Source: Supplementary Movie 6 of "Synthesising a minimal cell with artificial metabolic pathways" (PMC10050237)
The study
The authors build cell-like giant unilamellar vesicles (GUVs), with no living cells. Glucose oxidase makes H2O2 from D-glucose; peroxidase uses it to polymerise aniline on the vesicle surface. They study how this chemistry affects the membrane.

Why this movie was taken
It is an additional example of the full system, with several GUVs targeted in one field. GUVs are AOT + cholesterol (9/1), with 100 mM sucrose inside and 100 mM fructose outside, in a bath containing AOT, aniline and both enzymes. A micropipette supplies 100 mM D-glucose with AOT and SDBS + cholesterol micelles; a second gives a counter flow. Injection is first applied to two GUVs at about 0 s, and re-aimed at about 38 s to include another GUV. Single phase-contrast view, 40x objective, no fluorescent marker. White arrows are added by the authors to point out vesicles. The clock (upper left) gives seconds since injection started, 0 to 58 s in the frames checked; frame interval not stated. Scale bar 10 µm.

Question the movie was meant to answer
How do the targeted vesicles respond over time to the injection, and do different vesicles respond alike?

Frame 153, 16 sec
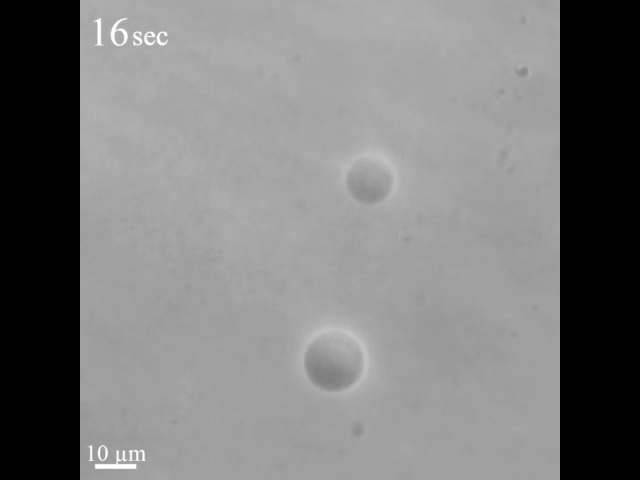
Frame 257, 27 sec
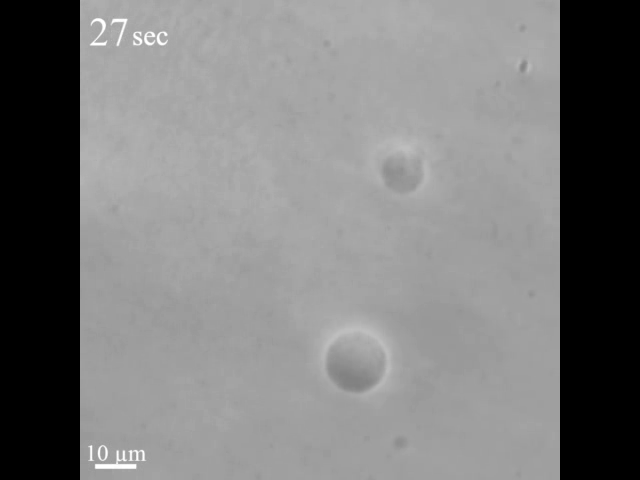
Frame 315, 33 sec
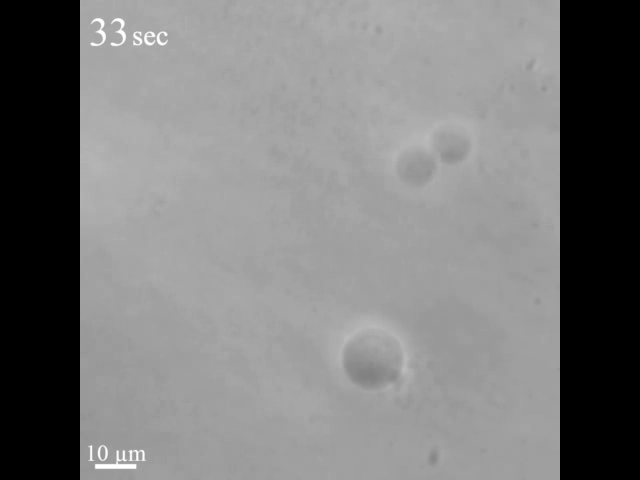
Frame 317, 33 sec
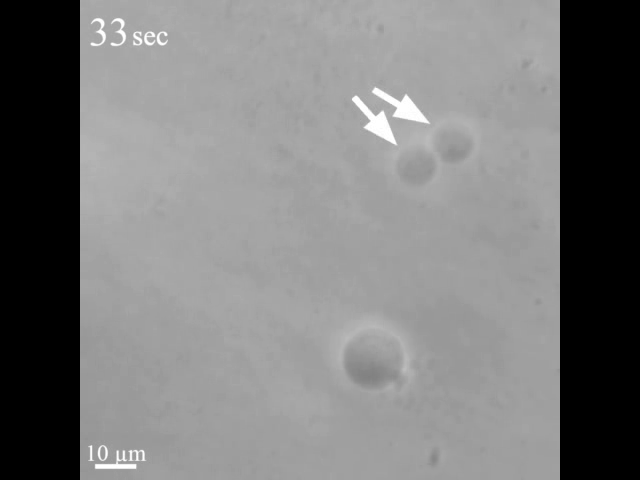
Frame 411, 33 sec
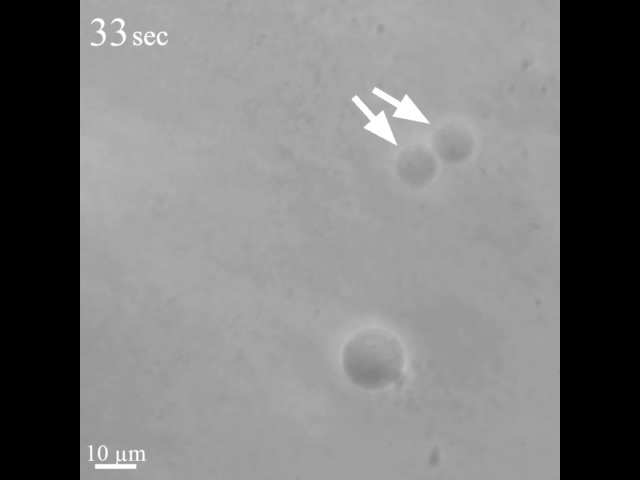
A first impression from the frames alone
Large membrane surplus appears within seconds after a long silent period, suggesting a hidden membrane reservoir or a nested vesicle. Seen: the vesicle stays a round sphere of near-constant diameter until about 23 s. By 29-33 s it has become two spheres of about 9.5 µm, the second sliding out from behind or within the outline of the first. Geometry: the pair needs roughly 40-55% more outer membrane than the parent, yet a fixed-volume sphere with even about 1% spare area should already look non-round. Inference: growth may accelerate abruptly, may have been hidden by flattening along the viewing axis, or the area may already exist as extra lamellae, inner tubes or a sucrose-filled inner vesicle. An inner vesicle holding the same sucrose would be nearly invisible in phase contrast. If it were expelled (birthing), the pair would need only modest added volume and no net new membrane. That would change what 'division' means here.

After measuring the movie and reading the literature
Late, fast vesicle budding, partly hidden from view
An artificial cell looks unchanged for about 23 seconds, then becomes two within about 10 seconds; the second lobe first appears stacked over the first, a course close to the delayed growth the authors already plot, and nothing seen requires a hidden inner vesicle.

What is not tested comes first. No membrane stain or z-stack exists, so neither the number of membrane layers nor the shape along the viewing axis is known. What follows about cause is inference.

The first reader's observation holds for this one vesicle. It keeps a round outline of 11.2-11.4 µm until about 22-23 s, and by 33 s two spheres of about 9.4 µm lie side by side. The best pair fit needs 36-40% more membrane than the mother; usable fits span 35-61% because size depends on focus, and poorer fits fall to 20-32% (29).

The hidden-vesicle reading is not supported. From 23 to 28 s the sharp outline shrinks steadily to 9.9 µm while staying nearly circular (15). Its interior becomes mottled (24), then a bright cap and a pale defocused lobe appear, overlap the first lobe, and slide out (7, 12). The neighbour, fitted alike, only swells from 14.50 to 14.80 µm. Outline shrinkage as an overlapping lobe appears was seen in 4 of 4 first divisions measured (Movies 3-6; 15, 35, 39), with a quiet phase in 3 of those 4; Movie 4 was defocused early. In the one side-on case, Movie 2, the bud's radius grows 41% while the main lobe's falls 12% (39). The lobes exchange contents, which a fixed-size inner vesicle would not do. Movie 1, without cholesterol, elongates and forms no second sphere (36).

The delay is in the paper. Growth in pure AOT vesicles starts after about 50 s from glucose or 20 s from peroxide, matched to polyaniline formation (6, 9, 42). Fig. 5b plots area of 1.04 at 30 s and about 1.6 at division (13). Daughter sizes in Supplementary Fig. 6b imply a mean area gain near 45%, so this pair is typical (40).

Three measurements sit badly with a simple growth story. The area gain, about 36% in 10 s, is several times faster than in Fig. 3b (42). Volume also seems to rise 12-22%, against swelling of about 0.2% per second (15, 41); focus error may contribute, but the authors' figures show volume gains too (13, 40). And in Movie 2 the summed area rises only 3-17% while the bud grows, depending on how open the neck is (39). In the second round, one large vesicle also looks as if it holds a dark sphere inside it, although overlap out of focus looks the same (30).

I therefore put ordinary delayed budding at 72%, a membrane reservoir at 12%, slack along the viewing axis at 9% and an expelled inner vesicle at 5%. The nearest opened paper is the source itself. What is left is a caution: an outline can hide a lobe lying along the viewing axis.

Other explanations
(1) Pre-formed inner vesicle expelled, about 5%. For: an inner vesicle with the same sugar would be hard to see (knowledge); in the second round the large vesicle shows a dark sphere inside a pale outline that slides out (frames 639-691), which looks nested, though overlap out of focus looks the same. Against: Movie 2's lobes exchange volume (39); the Movie 6 outline shrinks smoothly and both daughters are round and dark (12, 24); a shell left by a 9.4 µm sphere would have about 45% surplus area (inference). Not excluded for Movie 6 itself. (2) Reservoir in lamellae, tubes or folds, about 12%. For: gentle hydration (34) can give non-unilamellar vesicles (knowledge); the fast area gain, item (a). Against: no direct sign; comparable area gains in the authors' first divisions (13, 40). (3) Slack or a lobe already along the viewing axis before 20 s, about 9%. For: Movie 2 starts with an overlapping lobe (36); it would ease the volume problem. Against: no interior structure before 23 s (24) and steady round outline (15). (4) A passing vesicle, about 2%: against it, the parent shrinks as the lobe appears (12, 15).

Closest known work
PMC10050237 (source, opened): same lag, flat-then-jump area, sphere to two-sphere shape and division, plotted for another vesicle; left over is only the Movie 6 time course and the shrinking-outline sign of an overlapping lobe. PMC6336860 (opened by word search only): giant vesicles bud and divide as phospholipid is made in place; different chemistry. PMC9224789 (review, opened by word search only, 33): budding and division in general; no hit for birthing, nested or inner vesicle. PMC4021875 (abstract only, 27): inner vesicles made by micromanipulation; no expulsion. The authors' 2019 Commun Chem paper was not found in the search (26).

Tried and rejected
Viewer gain 2 saturated the images (1, 2). First tracker started off-target (11). Second-daughter fit that drifted to the halo (25). Author freezes as cause: they come after the event (3). Whole-field focus or light change: neighbour steady (15, 24). Movie 5 frames 21-51 and Movie 4 frames 21-41 and 291-331: fits spoiled by focus or overlap, not used (35, 39). Withdrawn from my first draft: that focus error is enough to explain the volume gain; Supp. Fig. 6b and Fig. 5b also show gains (13, 40).

